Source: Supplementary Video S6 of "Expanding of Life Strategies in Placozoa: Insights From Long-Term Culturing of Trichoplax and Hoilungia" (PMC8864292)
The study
The authors keep four placozoan species (haplotypes H1, H2, H4, H13) in culture for years and describe their feeding, body forms, vegetative reproduction and regeneration. Placozoans are tiny, flat, ciliated marine animals. "Swarmer" is the name for a small juvenile formed without sex, given in this paper as about 15-30 µm across.

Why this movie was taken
To show a living swarmer of Hoilungia sp. (H4 haplotype). It is a single-panel transmitted-light colour view; no fluorescent marker is mentioned. H4 cultures were fed the green alga Tetraselmis marina with the filamentous cyanobacteria Spirulina versicolor and Leptolyngbya ectocarpi, so food organisms and debris may share the field. Nothing in the frames is labelled, so which body is the swarmer must be judged by eye. No clock or scale bar is visible; frame interval, playback speed and magnification are not stated. Many frames are repeats (about 498 distinct of 4478).

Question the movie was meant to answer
What does a swarmer of this species look like alive, and what, if anything, does it do over time among the material around it?

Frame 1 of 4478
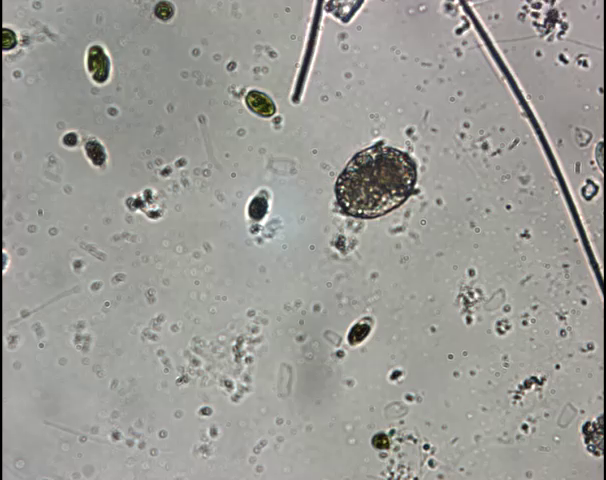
The likely subject is a Hoilungia swarmer, a tiny juvenile made without sex and lying among its food and culture waste. The best candidate is the large, compact oval body packed with refractile granules and bounded by a sharp, dark edge. It is about two to two and a half times as long as the green oval cells, probably Tetraselmis; if those are 12-16 µm, it measures roughly 25-40 µm, near or slightly above the paper's upper size for swarmers. A protist or cyst could look similar, so the identification is provisional.

In adult placozoans, a ciliated lower epithelium glides over algae and releases enzymes that digest them outside the body, while fiber cells lie between the upper and lower layers. A swarmer would need working cilia to travel and to reach food. The granules may be lipid, yolk-like reserves or digestive inclusions; contrast alone cannot tell which.

For now the body is rounded rather than spread into a plate, and no cilia are resolved. Some algae keep full green contents, while others have dark, shrunken contents inside a clear wall and are probably dying. One still cannot show movement, so the test is whether this body rotates, changes shape or travels while its surroundings stay put.

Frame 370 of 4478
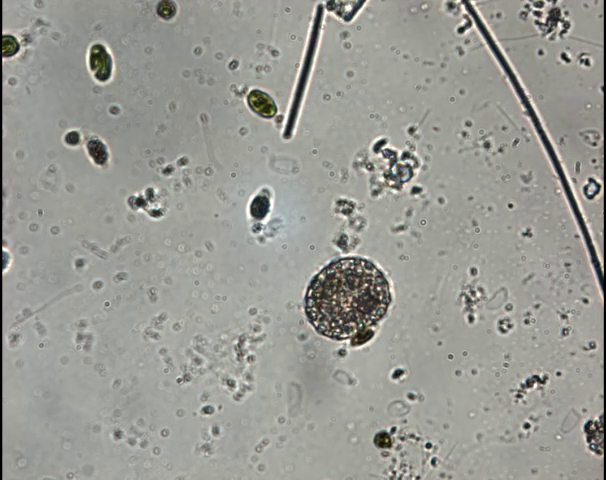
The swarmer candidate travels under its own power, about one and a half body diameters from a debris clump it had covered to a dark, shrunken alga. Neighbouring algae and particles barely shift, so bulk flow or stage movement is unlikely. This argues against a resting cyst. Cilia probably drive the travel, but none are resolved.

Before it gets going, its free margin folds inward, away from the main clump, and the body is briefly bean-shaped (about frames 41-57). A rigid body cannot become concave by tilting, so the body is soft; contraction is possible. It moves fastest as it pulls clear, then slows to a creep on reaching the alga, which swings round and ends partly overlapped by the body's edge. That could be arrest at food or simple pushing; no digestion is visible.

The outline then rounds from oval to nearly circular, exposing a ring of bright granules near the rim. It may be spreading, or turning its broader face toward us. In Trichoplax, similar refractile inclusions are the "shiny spheres" of the upper epithelium; that match is a guess here.

A slim, pale cell about two thirds as long as the body swims in and out across the long filament, turning as it goes; it is probably a ciliate. Swimming alone therefore cannot mark the larger body as placozoan. The dark straight rod slides along its own axis, consistent with a gliding cyanobacterial filament.

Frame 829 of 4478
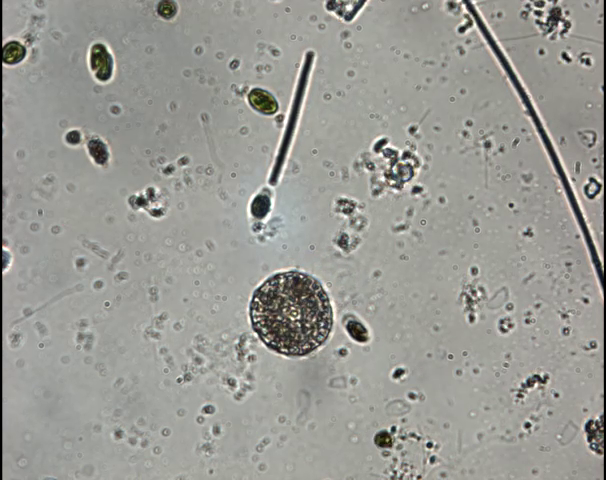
The swarmer candidate dwells beside the alga without visibly consuming it, then swims off. It first stays almost in place, next creeps slowly away, and in the last sixth or so of the interval covers more than half of its total travel, about two thirds of a body length. Such stop-and-go travel would fit cilia changing their beat or their grip on the surface, but no cilia are resolved.

While in contact, the alga slides partway round the body's rim and turns. When the body leaves, the alga follows briefly, then is left behind. Ciliary currents or sticky mucus could do this; simple pushing cannot easily explain the trailing. The alga emerges with its wall and dark contents intact, which weakens the earlier idea of arrest at food, though slow digestion cannot be excluded.

The body stays nearly circular with its rim granules visible, so a disc or a sphere both remain possible. The filament, by contrast, glides steadily until its tip reaches another dying alga.

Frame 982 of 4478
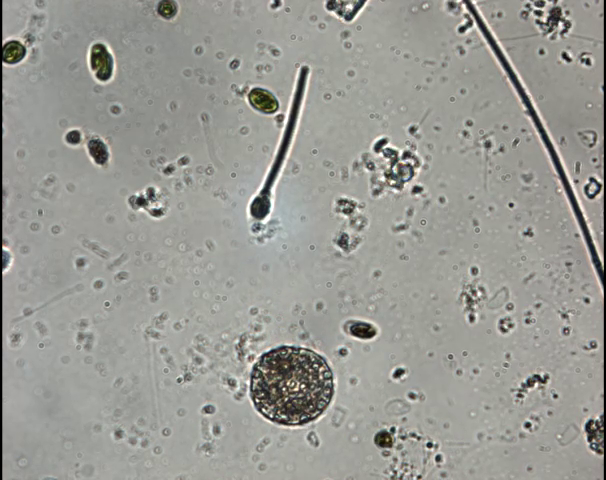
The swarmer candidate keeps swimming, covering nearly one body diameter in an almost straight line, with a brief lull before the final stretch. Its outline stays circular, so travel does not need visible crawling or elongation; ciliary propulsion remains likely.

A fine thread at the body's edge travels with it and swings from the side facing the abandoned alga to the trailing side. Rim granules seem to shift the same way, suggesting slow rotation. The thread could be mucus, a stuck bacterium or a flagellum; a single flagellum would favour a protist, so identity stays open. Pale fragments ahead and alongside are carried forward, and the alga turns with a gap between it and the body, supporting local flow or mucus over simple pushing.

The cyanobacterial filament keeps gliding after meeting the other dying alga. Its rear end advances while the alga barely moves, so the filament bows: its own propulsion is bending it against an obstacle that holds.

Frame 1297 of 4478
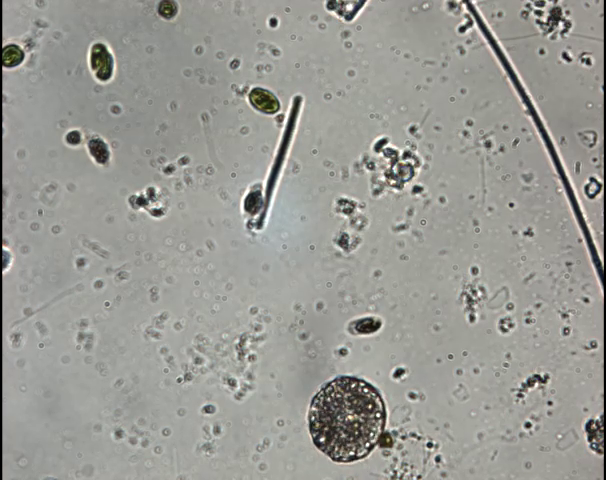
The swarmer candidate makes a hooked U-turn, so it can steer as well as swim forward. It moves steadily away from the abandoned alga, slows sharply as it veers sideways, then speeds up on a returning course beside a small green cell. The surroundings stay put, so the turn is its own; a shift in ciliary beat direction is likely, though no cilia are resolved. Its outline narrows into a slight oval and the rim granules become less distinct, suggesting it has rolled or tilted, although a true shape change is possible.

The body's edge overlaps the green cell without displacing it, so this could be contact or passing at another depth; no feeding is visible. The abandoned alga swings one way as the body leaves and partly back as it returns, without being touched, which supports coupling by flow or a mucus strand.

The cyanobacterial filament's obstacle did not hold: its tip slipped past the dying alga, and the filament sprang straight and kept gliding, showing elastic bending.

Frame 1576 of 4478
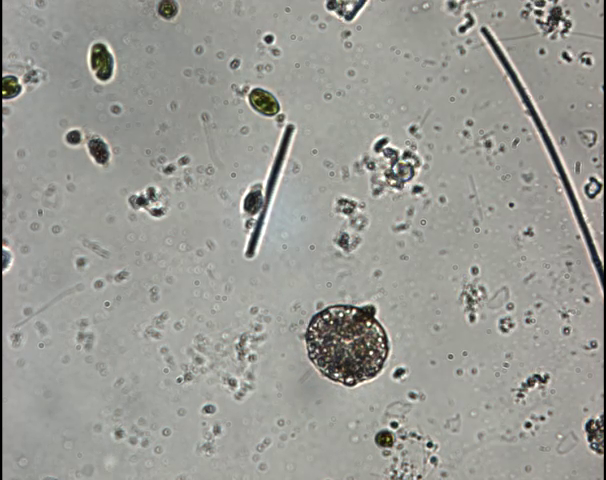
The swarmer candidate returns to the alga it had left and slides partly over or under it. Travel stays stop-and-go: a move, a near pause, its fastest stretch as it closes in, then slowing once they overlap. The alga pivots lengthwise toward the body across a gap, again fitting flow or mucus, then swings flat against the rim on contact. Now only a small part protrudes. A flat feeder might cover food this way, but the alga is hidden rather than demonstrably engulfed or digested, and one return may be chance.

The small green cell is left behind in place and intact, so the earlier overlap was passing. A dark particle also reappears unmoved after being covered, so the body's edge probably lies at another depth. The fine thread swings toward the trailing side and the rim granules sharpen, consistent with rolling.

Both cyanobacterial filaments glide along their own axes; the long curved one now brings its rear end into view.

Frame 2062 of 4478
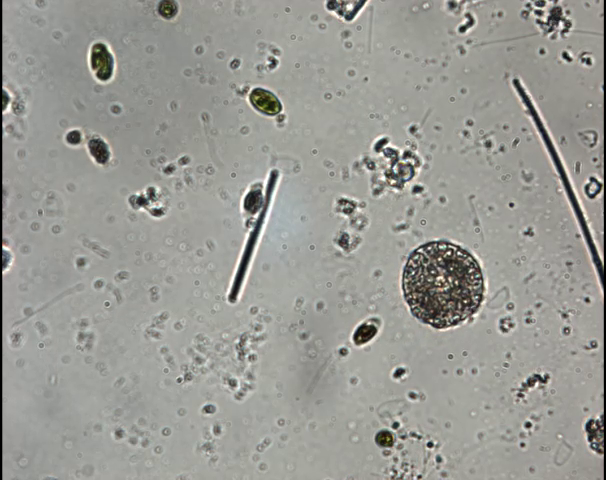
The swarmer candidate handles the alga without visibly consuming it, and its soft body changes shape repeatedly while it does so. It shifts across and back beside the alga, and from early on its margin dents inward where the alga lies. The dent comes and goes and is deepest around frame 1737, when the alga sits in a notch of a heart-shaped outline. Meanwhile the opposite rim turns lumpy and the body's apparent area falls by about a fifth. Tilting a rigid disc or sphere could not make that notch, so at least part of the shape change is real. In adult placozoans, contractile epithelial cells fold the body; similar contraction here, or passive yielding against the alga, is possible. A flexible protist could also bend.

The body next covers the alga, moves fastest as it uncovers it, and slows after separation while regaining a round outline and its full area. The alga reappears with wall and contents present, arguing against engulfment, though slight external digestion would not show.

The fine thread that had trailed the body stays where it was when the body moves off. It was therefore not part of the body, and this weakens the idea of a flagellum.

Both cyanobacterial filaments keep gliding steadily.

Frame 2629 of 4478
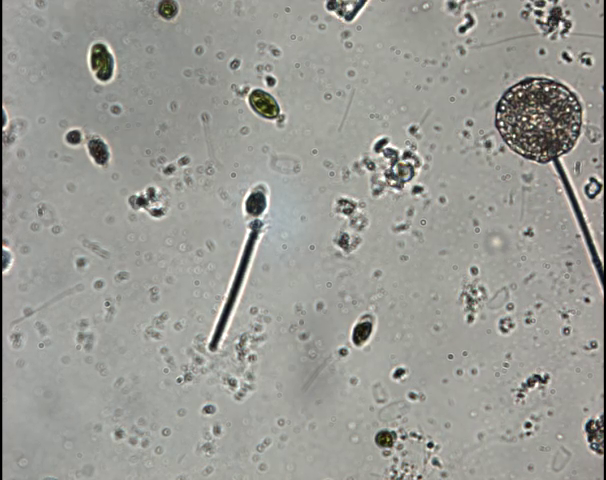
The swarmer candidate leaves the alga and swims about two and a half body diameters to a cyanobacterial filament, again changing pace. It moves off at moderate speed, slows almost to a stop, then accelerates into contact. It stays fast while sliding across the filament's rear part, as its course swings toward that free end, and slows somewhat afterwards. Contact with potential food therefore did not stop it. Contact-guided steering or chance could explain the new course.

The filament stays straight, suggesting little mechanical load or travel at slightly different depths. Its free end is hidden about where steady gliding would put it, so the apparent junction need not mean attachment or feeding.

The body keeps a nearly round, faintly scalloped outline, and its refractile rim granules finally form a sharper ring, consistent with tilting or refocusing. A pale granular clump emerges from under its trailing edge and stays behind. A similar clump lay at the same place before the body arrived, so this is old debris it passed over rather than waste or dropped material.

The shorter filament pulls clear of its dying alga, which pivots but stays in place, showing that their contact was not a firm bond.

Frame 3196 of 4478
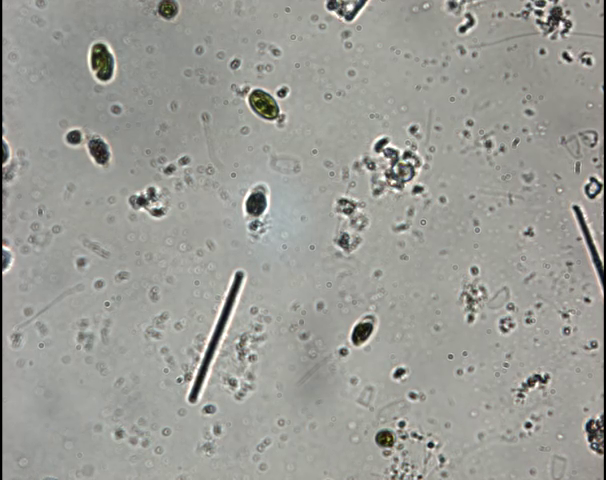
The swarmer candidate disengages from the cyanobacterial filament and swims out of view by about frame 2880. It keeps a sustained pace of roughly 0.9 body diameter per 100 frames, a little faster than during its approach, and stays round with a clear rim of granules. The filament neither follows nor bends, and its free end emerges blunt and intact, already some way along its own path. This confirms that gliding had carried the end beneath or above the body, and argues against attachment or feeding. The meeting was brief, so it does not tell us whether the animal can eat this cyanobacterium.

Both filaments keep gliding after the body has gone, so their movement is their own. The shorter one also clears the debris beside the dying alga, which stays put.

A very fine thread left near the body's path slowly swings from upright to nearly crosswise, pivoting about one end, while compact particles nearby hold still. A thin, pale loop close by also turns. Loosely tethered, flexible objects could be swung by weak residual flow or thermal motion, so the thread need not be a motile bacterium.

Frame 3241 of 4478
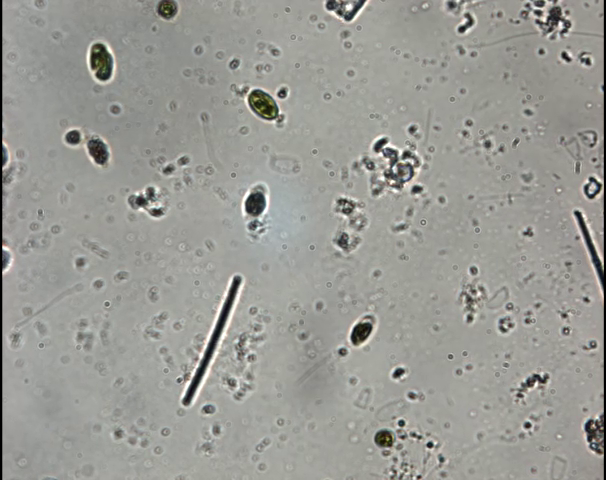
The swarmer candidate stays out of view, so this short stretch adds nothing about its behaviour. The algae, both green and shrunken, keep their outlines and contents and hardly move relative to one another, so the field shows no sign of a lingering current.

The shorter cyanobacterial filament keeps gliding without the animal, advancing along its axis by only about 4% of its length, its usual pace. In other filamentous cyanobacteria gliding needs a lubricating slime layer, although force measurements suggest that extruding slime is probably not what pushes the filament [PMC11178357]; no slime is visible here.

The filament's leading end also swings slightly sideways, turning the straight filament by about one and a half degrees in the first half of the interval. Its direction had already wavered by nearly as much while it glided clear of obstacles, so this is probably ordinary wobble from uneven grip on the surface rather than steering. No bowing is seen, unlike the earlier encounter with the dying alga.

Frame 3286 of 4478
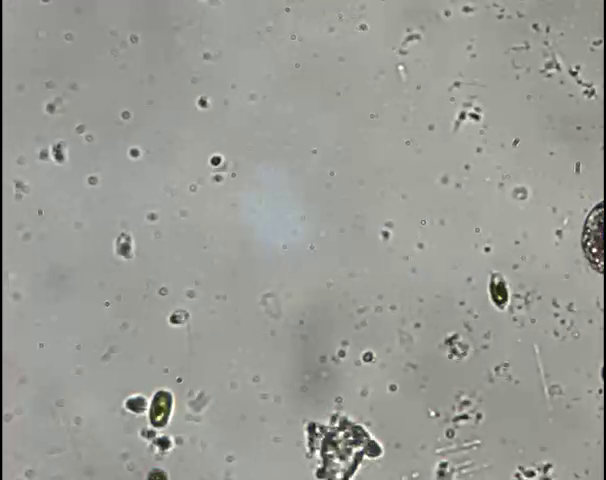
The swarmer candidate probably comes back into view because the observer moved the stage to find it. Algae, debris and filaments all streak past together midway, so none of that shift is their own movement; the view moves by nearly one field height, past the edge where the animal swam out. A large round body packed with refractile granules now lies cut off by the field's edge. Its visible height is about twice the length of a nearby green alga, which matches the earlier animal. It lies roughly three body diameters from the exit point, a distance that swimming at the earlier pace would cover in the roughly 400 frames since. That favours the same individual, although its path was not followed and a second one is possible.

Once the stage slows, the body slips slightly further out of view than nearby algae do, consistent with continued swimming at about its usual pace. Its rim stays smooth and its granules distinct. The green algae near it look intact, and no contact or feeding is visible.

Before the move, the shorter cyanobacterial filament keeps gliding slowly along its axis, and its small sideways swing has already reversed, so that was a wobble and not a new course.

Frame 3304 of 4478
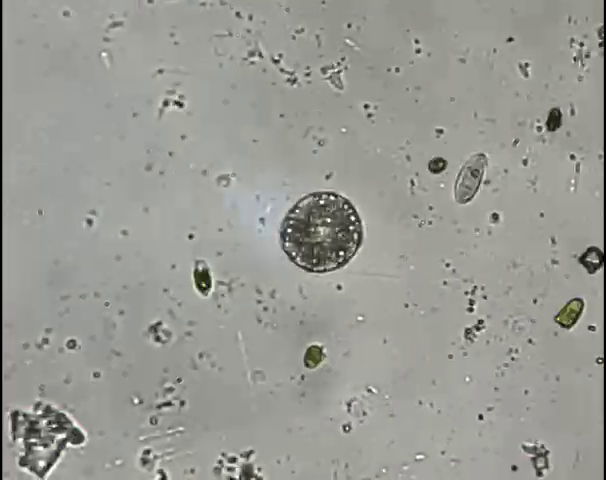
The swarmer candidate keeps swimming at about its usual pace while the observer brings it fully into view. Algae, debris and the body sweep across together, so almost all its apparent travel is stage movement. Relative to the nearest green alga and to debris, it shifts about an eighth of its diameter, slightly closer to that alga. This interval is very short, so even that small shift matches the pace of ordinary travel seen earlier and gives no sign of a pause.

Its whole outline is circular and roughly 2.3 times a green alga's length. Size and texture match the earlier animal, though the gap in tracking still allows a second one. Bright inclusions form a ring just inside the sharp rim, around a darker granular interior with a paler centre. That layout suggests surface-layer inclusions around an inner mass, as an optical section through a rounded placozoan juvenile might show, but no cell layers are resolved and a protist is not excluded.

A fine straight thread runs beside its rim; attachment is unclear. A slim, pale cell like the one seen at the start, probably a ciliate, is also in view. Nearby algae look intact and untouched, so no feeding is visible.

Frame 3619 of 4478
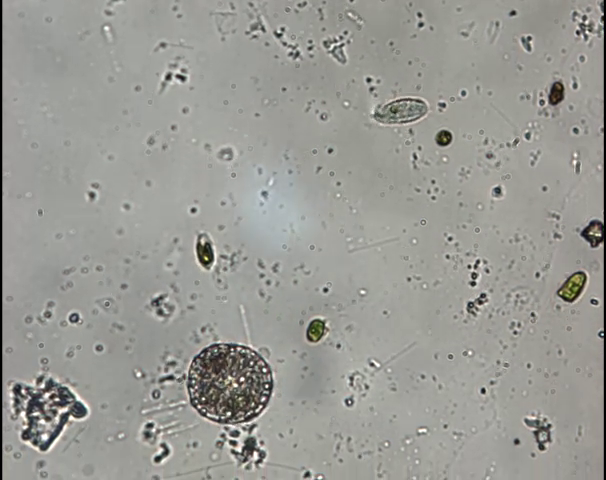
The swarmer candidate keeps swimming and passes the small green alga without taking it. It covers nearly two and a half body diameters along a fairly straight course, fastest as it approaches the alga, slower beside and beyond it, and slowest at the end; the small final shift of the whole field is stage movement. The alga stays in place and intact, so their overlap was probably passing at another depth rather than feeding. The body stays circular with its ring of inclusions, which fits ciliary propulsion of a sphere or face-on disc, though no cilia are resolved.

The fine thread seen earlier was not attached: it turns slightly as the body leaves and stays behind, probably deflected by flow or brief contact.

The slim, pale cell circles and turns repeatedly and twice comes up against a round green cell, tumbling it without taking it in. It has a pointed, beak-like end and a single green inclusion, and is probably a ciliate. Such a cell swims as freely as the larger body, so swimming alone cannot identify that body as placozoan.

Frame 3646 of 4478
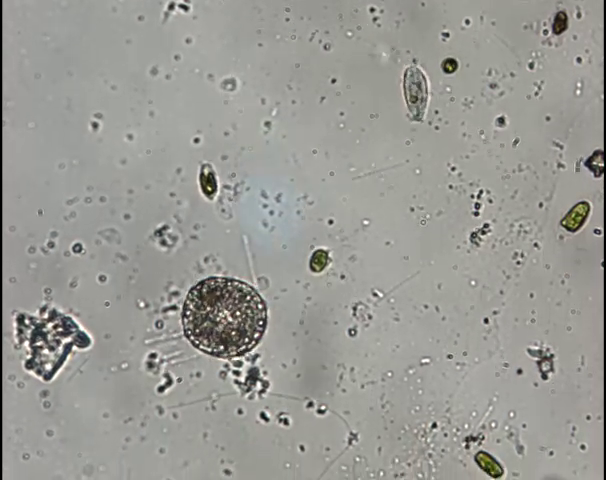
The swarmer candidate keeps swimming at somewhat less than its usual pace. The whole field moves because the observer shifts the stage; relative to nearby algae and debris, the body travels about a tenth of its diameter in this short interval, away from the small green alga and mostly in the second half. Scaled to time, that is roughly two thirds of its average over the previous interval, so it has slowed without stopping. Its outline stays nearly round, and a darker interior patch keeps to the same side, so it shows no clear turning. Adjacent debris and the straight rod at its margin hold their places, giving no sign of a strong feeding current, and no food is visibly taken.

The slim protist, by contrast, turns steadily through nearly a right angle while moving about one body length past the round green cell, which stays put. Its flexible heading fits ciliary steering. The small green inclusion toward its leading end could be ingested algal material or its own plastid.

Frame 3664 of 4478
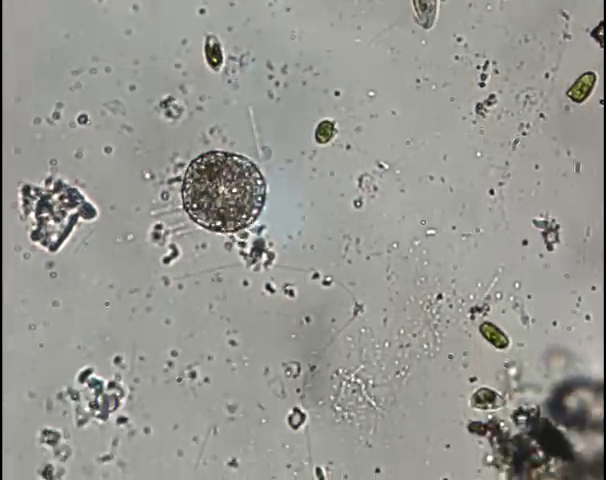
The swarmer candidate keeps travelling at a steady, moderate pace. Nearly all its apparent shift is the observer's stage movement; measured against the algae and debris, it moves a little under a tenth of its diameter in this very short interval, much the same pace as before. It continues away from the small green alga, so there is no stop. Ciliary propulsion is likely, though no cilia are resolved.

The stage shift brings back a rosette-shaped debris clump from the first field. By that landmark the body now lies within about one diameter of where the animal swam out of view, which makes a single animal circling nearby more likely than a second one.

Its margin slides farther over the straight rods beside it, which are neither dragged nor turned, so body and rods probably lie at slightly different depths. Its outline stays round and its darker interior patch keeps its place, giving no sign of contraction, rolling or feeding.

The slim protist is much faster. It now heads along its long axis with the end nearer its green inclusion leading, covering about two thirds of its own length and leaving the round green cell behind.

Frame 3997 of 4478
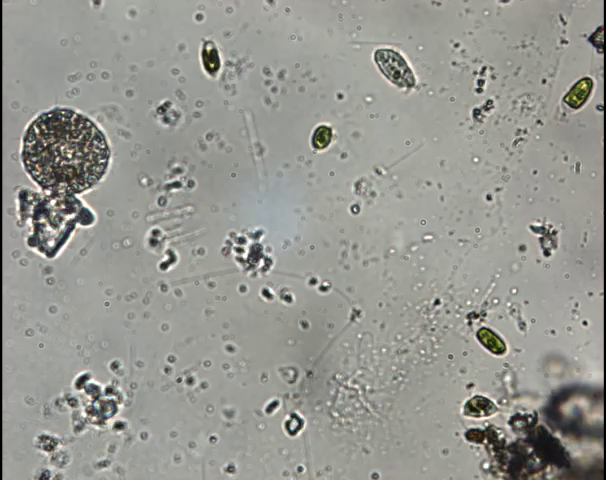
The swarmer candidate keeps swimming, covering nearly two body diameters away from the small green alga. Its pace rises slightly early, then stays fairly steady. The surroundings shift only slightly, so the travel is its own. Sustained ciliary propulsion remains likely, though no cilia are resolved.

Its course bends before it meets the debris clump, then carries it along the clump's margin without slowing. Steering or chance could explain the bend. The clump stays put, and the rods emerge undisturbed, so no strong feeding current or food-related stop is evident. The body remains round; its less distinct rim granules coincide with a refocus and need not mean reorganisation.

The slim protist leaves, and a similar cell swims in later. It carries a single green inclusion toward its leading end, as the earlier one did, so it may be the same individual returning. Fine bristles show at its pointed leading end, which fits a ciliate with stiff compound cilia.

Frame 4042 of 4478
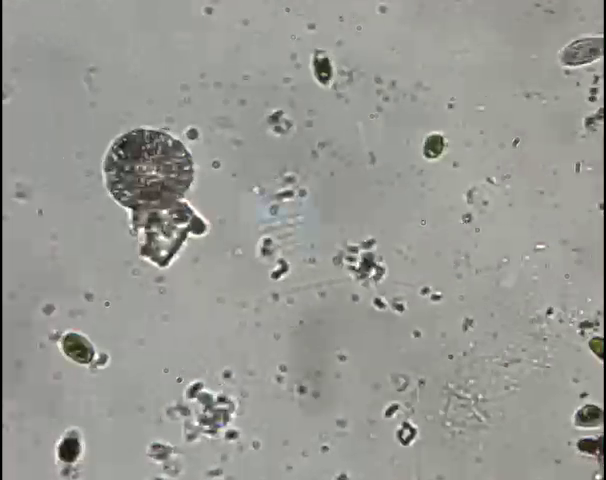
The swarmer candidate slides past the debris clump without stopping, which argues against arrest at a possible food patch. The surroundings sweep back and forth because the observer moves the stage; measured against the clump and the nearby small green alga, the body travels about 0.4 of its diameter along and slightly over the clump. That is somewhat faster than over the previous interval, so propulsion, probably ciliary, continues through contact or close passage.

The clump is neither dragged nor turned, and a dark particle emerges intact from the trailing rim and stays put. Body and debris therefore probably overlap at different depths, with little adhesion or flow between them. The outline stays circular; the smeared granules at the end are a compression effect, not internal reorganisation.

The slim protist swims about one and a half body lengths along a smooth curve, turning through about a right angle with its bristled, pointed end leading. It steers far more sharply here than the larger body does.

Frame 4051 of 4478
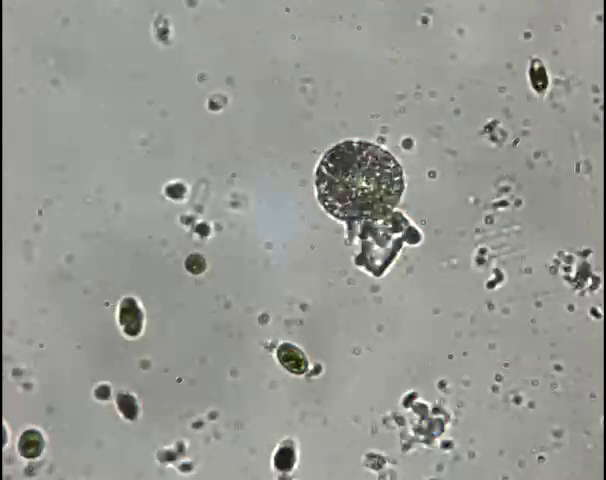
The swarmer candidate keeps swimming along the debris clump, still neither gripping it nor stopping to feed. Nearly all of its apparent travel is the observer's stage shift, completed early in this very short interval. Measured against the clump and the nearest green alga, the body moves only about a twentieth of its diameter, slightly widening its gap from the small dark particle behind it. For so brief a stretch that is its ordinary pace, allowing for measurement error, so it fits continued ciliary propulsion and no pause.

The clump keeps its shape and orientation, which again argues against strong adhesion or a strong feeding current. The body remains circular, and its bright inclusions are distinct again, supporting the view that their earlier smearing was not internal reorganisation. A faint green tint inside could be algal pigment, but unstable compressed colour makes it poor evidence of feeding.

The stage shift carries the slim protist out of view and brings back algae from the first field, still intact and none touching the body. The animal has therefore worked its way back beside the area it swam through at the start.

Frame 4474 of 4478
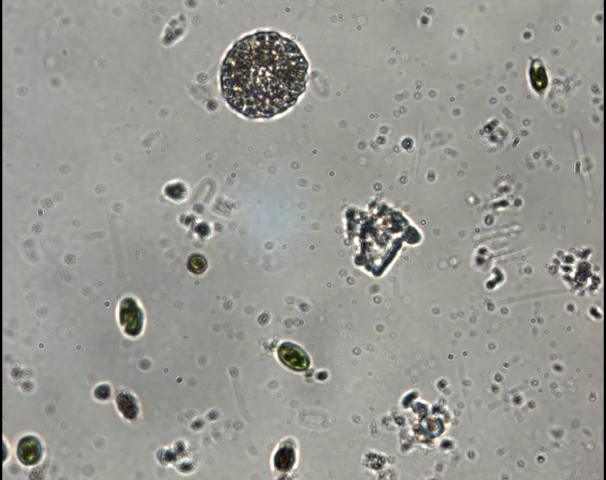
The swarmer candidate leaves the debris clump and makes a broad turn under its own power, so it can still steer after passing a possible food patch. The clump and algae hold still while it travels almost three diameters: it veers briefly around the clump's side, then bends the other way through a wide arc and heads off on a course about 120 degrees from its earlier one. It is fastest coming out of the turn and eases slightly afterwards. A shift in ciliary beat across the body could steer it, though no cilia are resolved.

The clump emerges whole, arguing against engulfment. A pale rod and a pale loop, perhaps an empty algal wall, turn as the rim passes, so light contact or local flow reaches nearby objects.

The rim is now clearly scalloped over closely packed granules. That could be surface cells bulging around inclusions, as in a multicellular juvenile, but no cell borders show. The movie thus supports a soft, steering swimmer, but shows neither feeding nor conclusive placozoan identity.

